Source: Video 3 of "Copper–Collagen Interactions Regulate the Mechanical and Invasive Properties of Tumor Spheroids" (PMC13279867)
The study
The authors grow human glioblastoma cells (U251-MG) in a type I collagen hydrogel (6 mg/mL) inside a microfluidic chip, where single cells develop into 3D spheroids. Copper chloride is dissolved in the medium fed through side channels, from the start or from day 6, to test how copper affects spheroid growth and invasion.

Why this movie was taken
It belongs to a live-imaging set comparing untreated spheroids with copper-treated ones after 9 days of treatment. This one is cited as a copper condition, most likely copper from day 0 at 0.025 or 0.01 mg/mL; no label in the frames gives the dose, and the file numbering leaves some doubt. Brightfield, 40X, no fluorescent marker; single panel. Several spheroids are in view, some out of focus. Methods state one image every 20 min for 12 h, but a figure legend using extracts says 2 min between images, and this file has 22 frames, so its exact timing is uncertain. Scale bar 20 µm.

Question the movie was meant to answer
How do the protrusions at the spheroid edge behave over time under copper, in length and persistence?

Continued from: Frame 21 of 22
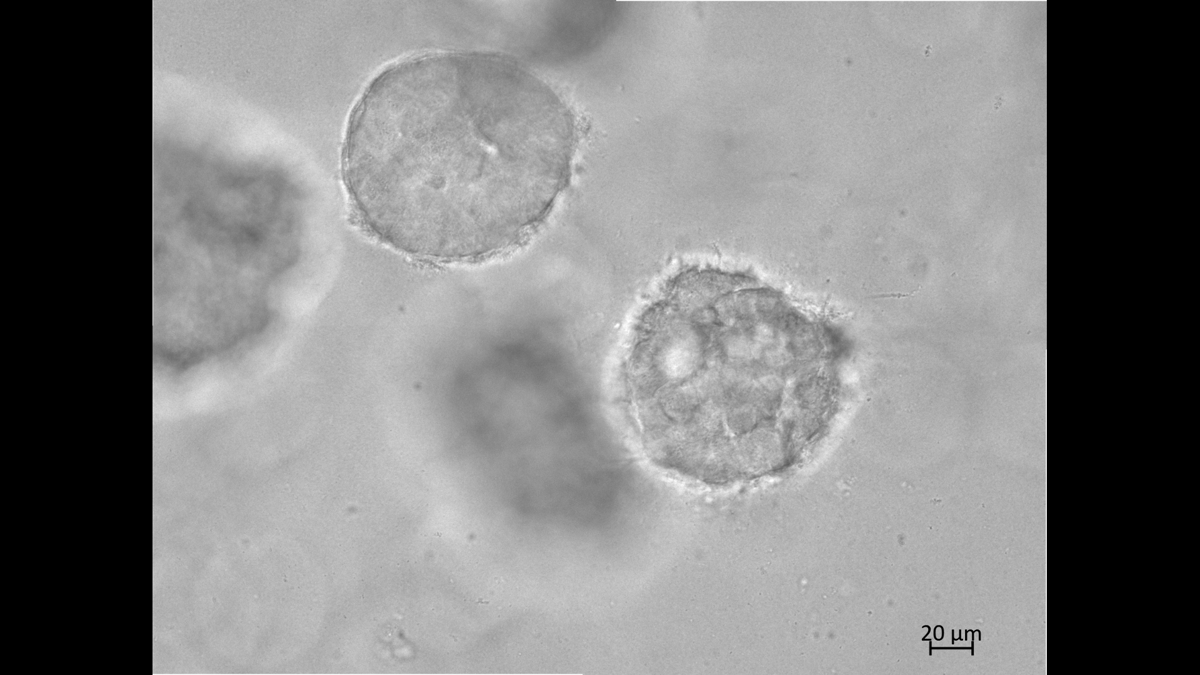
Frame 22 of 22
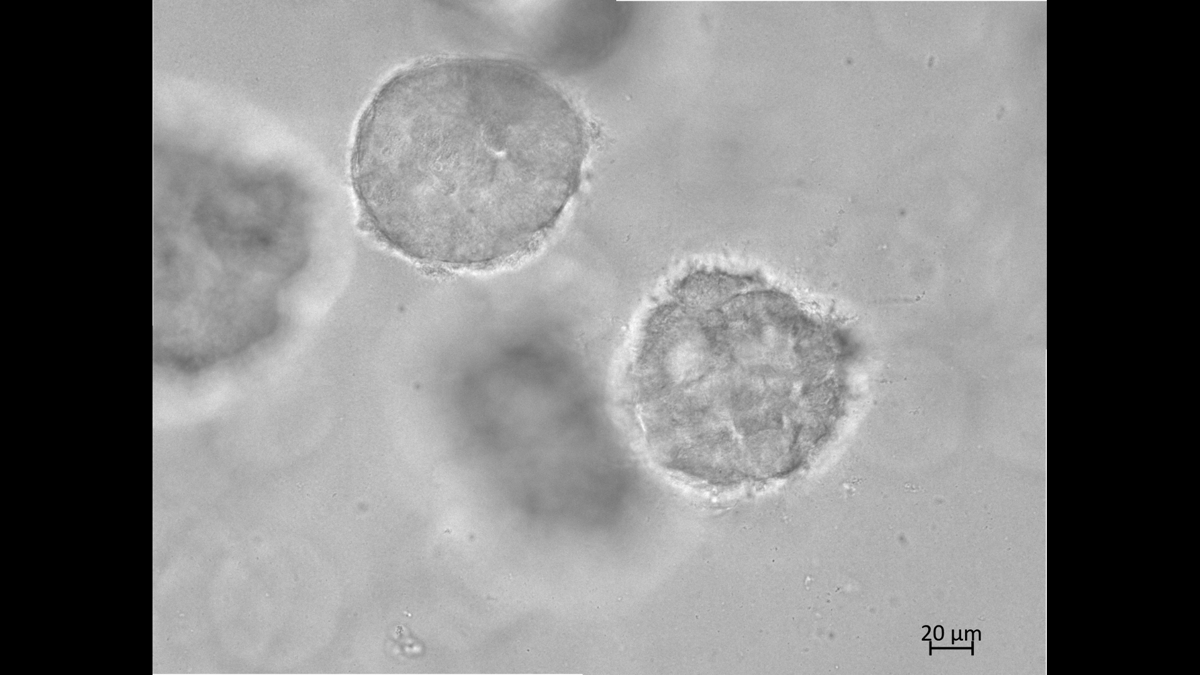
Both spheroids end the movie cohesive, with their rim cells still holding short protrusions and no visible escape into the collagen. All the in-gel structures shift together by about 4 µm, so this is not spheroid migration. The upper spheroid's fringe moves with it and stays thickest at the same patches. That supports material attached to the rim cells rather than drifting debris. Its inner crease persists as a small bright notch, while nearby texture changes with focus.

In the lower spheroid, the lobe borders and upper-rim spikes soften together, which again suggests defocus more than retraction. The straight strand beyond its outer flank stays in place as a thinner line ending in a dark dot below the blurred distant tip, still without a traced attachment to the spheroid.

Over the whole movie, most clear protrusions stay within about 30 µm. Two long processes were withdrawn early, one new spike grew to about 23 µm and then stood, and others kept their place and length. These cells therefore keep exploring the matrix, replacing some probes and holding others, without completing invasion. Without an untreated comparison that restraint cannot be credited to copper.

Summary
U251-MG cells form cohesive spheroids in collagen, and their rim cells probe the matrix with thin, presumably actin-driven protrusions. Over 22 frames, both in-focus spheroids stayed roughly 110 µm across and no cell clearly escaped. The run lasts 7 h at 20 min per image or 42 min at 2 min; four companion movies have 37 frames each, exactly 12 h at 20 min, so 7 h is likelier.

Early on, the lower spheroid withdrew two long processes: one arm of the forked process shrank from about 30 to 15 µm in frames 3–5, leaving a thread and a dot, and a straight process fell from 28 µm at frame 3 to 10 µm by frame 8. A new upper-rim spike then grew from about 5 to 20 µm in frames 7–10, peaked near 23 µm at frames 12–13 and still stood at about 17 µm at frame 17. Its neighbour kept about 15 µm throughout, losing branches. Inside both spheroids, creases deepened into borders and lobes from frame 8. Frames 17–18 lie close to the focal plane of frame 1, when both interiors looked even, so much of this rearrangement is real. From frame 19 protrusions and gel particles blur together through defocus. The shared drift is not migration.

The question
The movie answers for one spheroid in one plane. Most resolved protrusions on the lower spheroid reached 10–30 µm, with faint streaks of 35–50 µm that could be processes or collagen; the upper spheroid's stayed shorter. Persistence was mixed. Some processes retracted within one to three frames, while the upper-rim spike lasted at least eight frames after reaching 20 µm (10–17), and a bent underside process held about 20 µm from frame 14 to 19. At 20 min per image the spike grew about 15 µm/h, within the range of roughly 25 ± 15 µm/h for long protrusions of other cancer spheroids (PMC10605924). Frames 20–22 cannot establish retraction.

In U251-MG spheroids in a similar chip, copper-releasing nanoparticles shortened the longest protrusions, in step with the intensity of copper release (PMC11935094). The companion movies range from an almost smooth spheroid to bodies with processes over 50 µm, but none is labelled in its frames. Without a confirmed dose and control, copper's effect here cannot be judged.

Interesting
Neighbouring spheroids differ at the rim: one carries long processes, biased away from its neighbours, and the other a short fringe (frames 1, 8, 14). Clonal state, local collagen or soluble cues could cause this. I am fairly sure of the difference, less so of the bias, since focal depth contributes. Z-stacks of actin-labelled clones with collagen reflectance would test it.

A distant tip about 50 µm out held its place all movie while the visible shaft behind it shortened from over 25 to about 8 µm (frames 2–17); a strand below it appears in another plane in frames 19–22. It may be a long process bending through depth, perhaps resembling the tumour microtubes known in glioblastoma, a remnant left by retraction, or gel debris. Confidence is low. Membrane labelling in 3D, then laser cutting of any shaft, would show whether it is connected and under tension.

The lower spheroid's lobes follow a crease that deepened from frame 8 and kept similar positions in frames 17–20. Confidence is moderate that these borders exist and sharpened during filming, low on the cause. Nuclear and cadherin imaging in 3D, with and without myosin inhibition, could test contraction.

